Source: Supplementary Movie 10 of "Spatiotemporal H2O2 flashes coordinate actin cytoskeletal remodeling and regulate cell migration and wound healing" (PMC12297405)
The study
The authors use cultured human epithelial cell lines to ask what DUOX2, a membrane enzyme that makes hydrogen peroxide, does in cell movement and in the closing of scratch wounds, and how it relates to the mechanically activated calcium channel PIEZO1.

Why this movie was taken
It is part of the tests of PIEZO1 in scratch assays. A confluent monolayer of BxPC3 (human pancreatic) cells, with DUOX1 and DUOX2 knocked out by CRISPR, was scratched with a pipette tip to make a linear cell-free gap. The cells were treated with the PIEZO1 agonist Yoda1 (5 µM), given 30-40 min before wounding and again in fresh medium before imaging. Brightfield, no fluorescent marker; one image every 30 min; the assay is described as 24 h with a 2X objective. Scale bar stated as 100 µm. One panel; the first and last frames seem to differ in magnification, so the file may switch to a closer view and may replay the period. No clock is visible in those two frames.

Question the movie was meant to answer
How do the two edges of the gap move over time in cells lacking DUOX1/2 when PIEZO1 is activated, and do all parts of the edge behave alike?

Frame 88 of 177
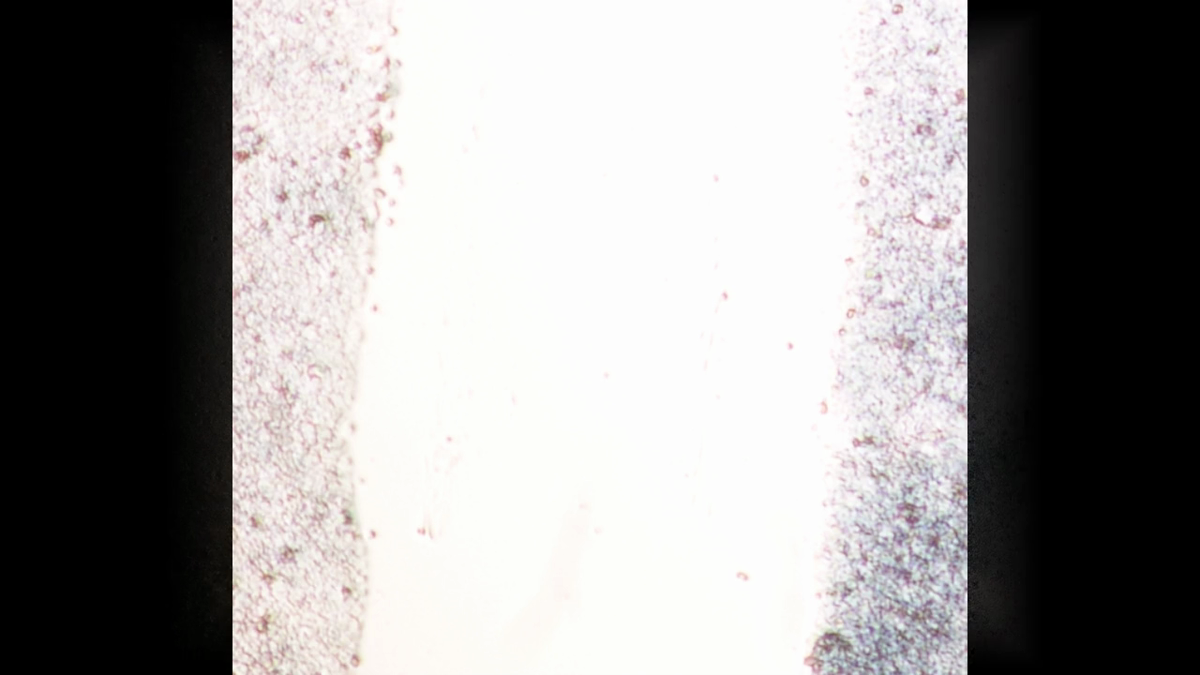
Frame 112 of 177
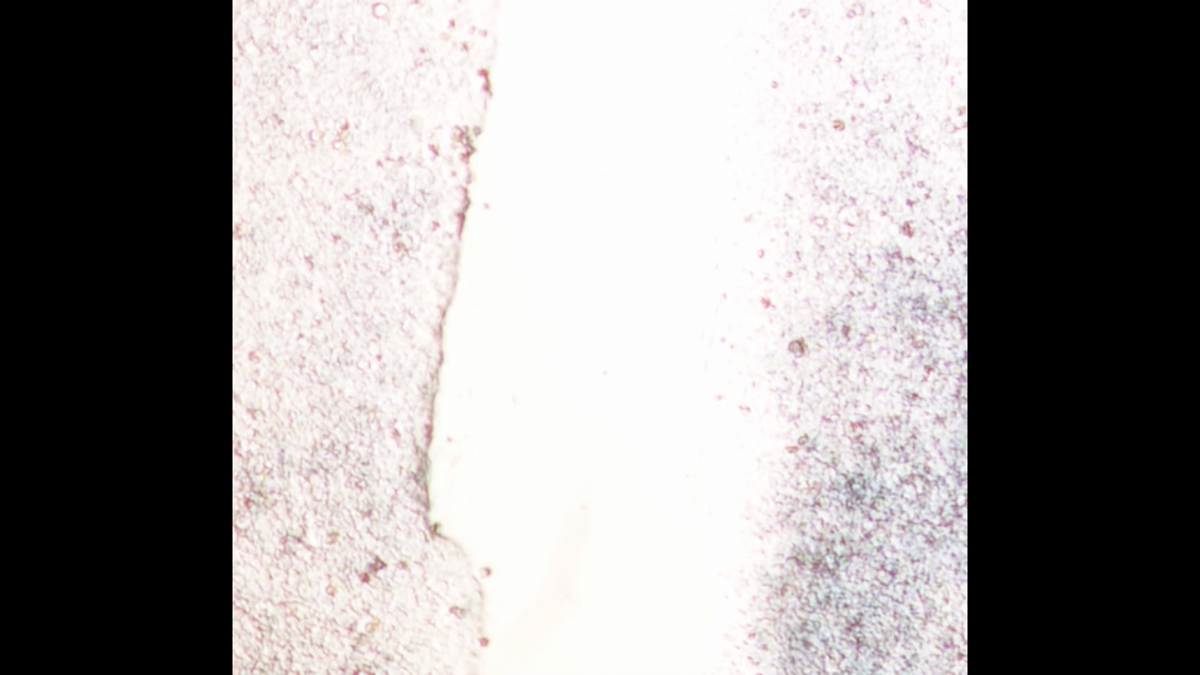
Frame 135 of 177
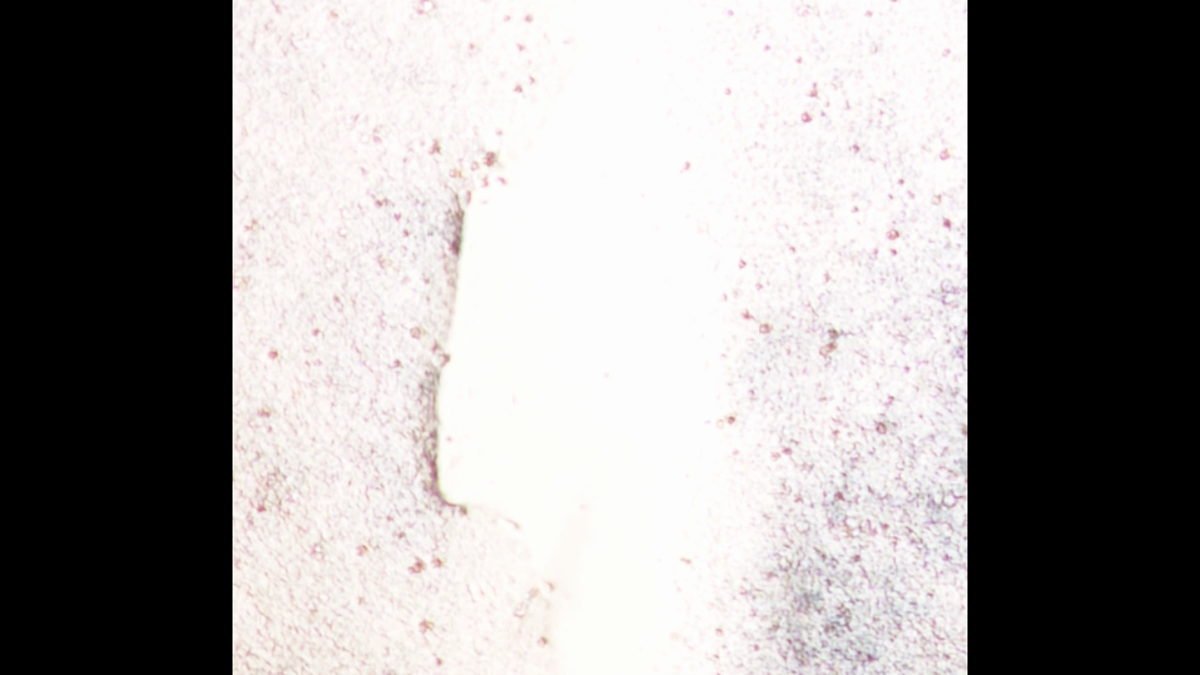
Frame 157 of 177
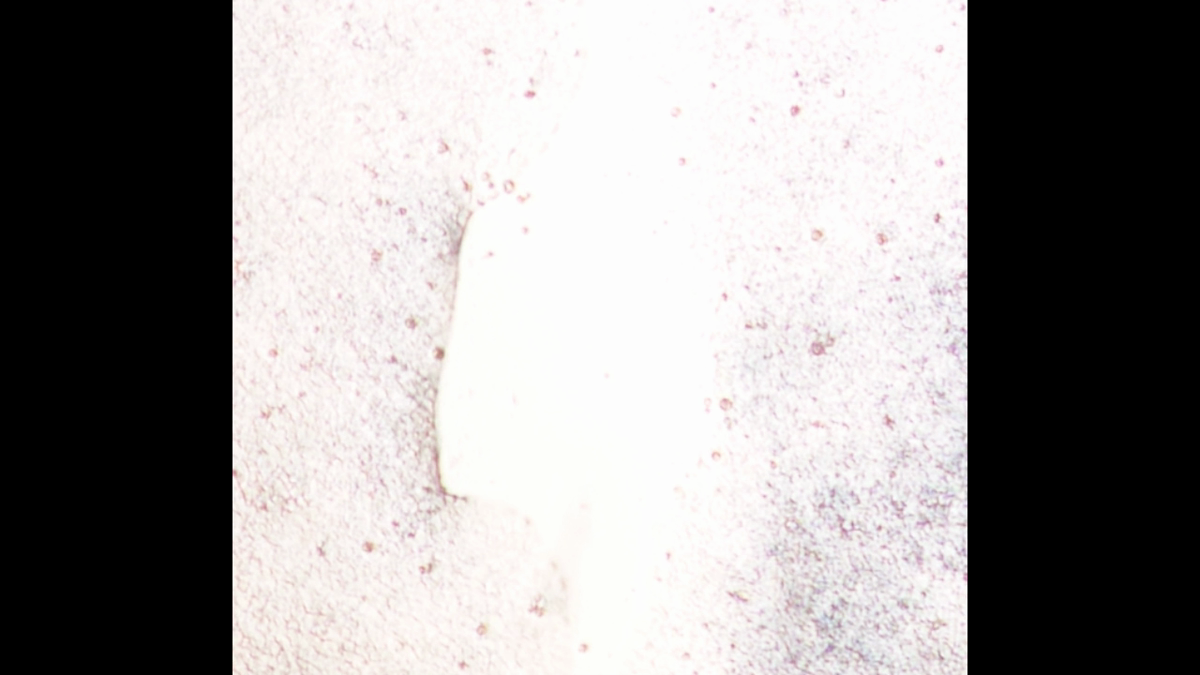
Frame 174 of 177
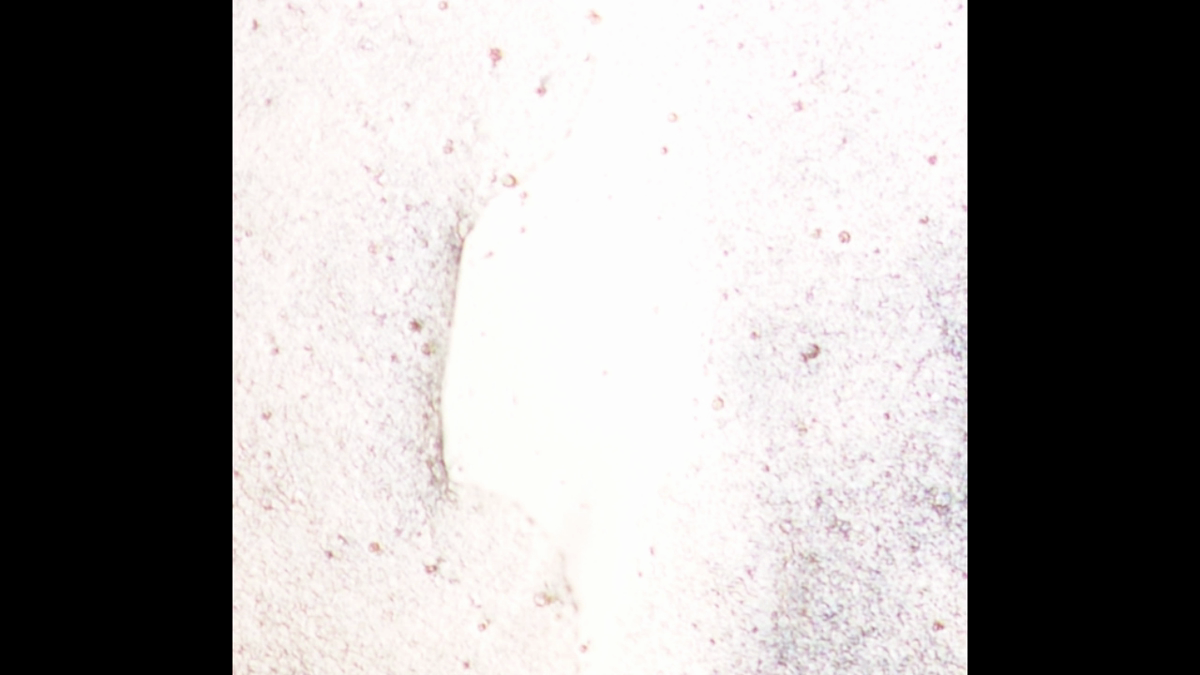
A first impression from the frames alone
A front that was advancing evenly arrests locally for hours under a smooth, dark rim while both flanks keep crawling. Seen: the left margin is nearly straight until about frame 99. One stretch then almost stops while cells above and below advance, leaving a steep-sided bay whose rim neither retracts nor clearly advances until a small gain near the end. Inference: protrusion is switched off or balanced locally, by a contractile edge cable, a rolled edge or poor adhesion. The sharp boundary between moving and stopped cells under the same agonist is not explained by the background. It also differs from the edge retraction reported for Yoda1 in keratinocytes.

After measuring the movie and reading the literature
Stalled wound edge, already shown, beside dish marks
In one scratched sheet of drug-treated cells, two stretches of the left edge stopped for hours, as the authors already show; they lie near rows of small fixed marks on the dish, so a local surface obstacle is a possible but unproven reason for where they stopped.

The arrest is real, but it is already in the source paper, and the cause cannot be tested with these movies.

In one wound, a pancreatic cell sheet lacking DUOX1/2 and treated with Yoda1 moves into the gap as a nearly straight front for about 7 h. Then one stretch of the left margin stops. Its median position goes from 322 to 450 px by about 9 h and stays within about 5 px for the rest of the record, while the flanks gain roughly 100 px more. The rim becomes smooth and dark. A second bay forms lower on the same margin. Both views show the main bay, and duplicated frames do not explain it.

Two qualifications matter. The contrast with the flanks develops mainly between 8 and 14 h: by 11-13 h movement has nearly ceased behind bay and flanks alike. And the edge halts after a long advance; backward movement exceeds 5.5 px in only 2 of 13 row bins.

Fig. 7g puts red arrows on both bays of this same wound and calls them areas of cell front arrest; the text says cells attempted to retract but could not progress. Displacement gives little sign of retraction, though a balanced retraction force would leave none and was not measured.

The passages I read do not mention that the bare gap holds two rows of small fixed marks parallel to the wound before cells arrive. In the main-bay rows, 14 of 37 marks lie within 15 px of the later stopped contour; shifting that contour sideways gives 2.8 on average, and 1% of shifts do as well. Wider windows are weaker, at 5-7%. Along the left margin, 6-7 of 7 stalled bins carry marks against 4-5 of 11 advancing bins, but this is not significant once neighbouring rows are allowed for (p=0.11). Some marks were crossed, and the lower bay, which has more marks, largely fills by 24 h.

Untreated knockout cells in Movie 7 closed steadily in 10 of 10 rows, with no paired rows of marks. Agonist and substrate differ together there, so it cannot separate them.

I lean, at about 0.45, towards a local surface obstacle acting on a slowing sheet, perhaps with a contractile margin like that on non-adhesive patches. That cause, and the origin of the marks, are inferred. Pipette grooves are documented but did not slow average closure. Deciding tests: vehicle-treated knockout cells on scored dishes, and Yoda1-treated knockout cells leaving a removable insert, with actin and phospho-myosin imaged at the rim.

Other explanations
1. Authors' reading: retraction started by PIEZO1 but aborted without DUOX2 peroxide. About 0.2. For: agonist present; no stall in 10 of 10 rows of untreated KO. Against: backward movement above 5.5 px in only 2 of 13 bins; the stop comes at about 8-9 h after more than 100 px of advance, whereas the WT retraction is at 1-9 h; one wound. A retraction force balanced by protrusion would not show as displacement, so it is not excluded.

2. Contractile edge cable balancing protrusion, starting by chance. About 0.2. For: straight dark rim, sharp corners. Against: does not predict marks beside the contour, though that match is only modestly significant. It may also be the cellular form of the best explanation.

3. Agonist-related general slowing plus random front roughness. About 0.13 alone, probably a contributor. For: near standstill by 11-13 h; mean speed falls to zero (Fig. 7f). Against: sharp-cornered stop hours before the flanks slow.

4. Imaging artefact. Below 0.02: seen in both views and in Fig. 7g.

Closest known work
Nearest: PMC12297405 (opened), the source, which reports these two arrests. Left over: the time course, the lack of clear retraction, and an unproven association with dish marks.

PMC8577841 (opened): PIEZO1 enrichment at parts of a keratinocyte wound edge causes local retraction; Yoda1 slows closure. Here the edge halts without clear retraction.

PMC4309897 (opened): over non-adherent gaps, edges lose lamellipodia, show strong contrast and assemble actin cables. Similar look; those are designed patches that eventually close.

PMC6718675 (opened): pipette scratching left grooves parallel to the scratch (160 v 40 nm relief) without slowing mean closure. Possibly the same kind of mark; no local-front analysis.

PMC6587234 (opened in part): scratch versus insert protocols; no local arrest in passages read.

PMC4510701, PMC12527913, PMC3167843: search listing only, not opened.

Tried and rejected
Raw mark density by row against advance: rho -0.25, p=0.19, contaminated by dust discs and compression noise. Discrete marks by row: rho -0.59 to -0.73, p=0.11. A check returned no output and was rerun faster as a check. Raw dark-pixel density against contour shift: confounded by compression noise; replaced by discrete marks. Count of marks in the main-bay rows is 35 in a check and 37 in a check (different background images and row limits). The edge finder fails in thin flanks late on; replaced by a per-row finder and kymographs, which locks on to fixed marks in a few rows; those were not used. Duplicate frames and view change as cause: rejected. Searches on scratch damage and matrix-dependent cables gave nothing closer.

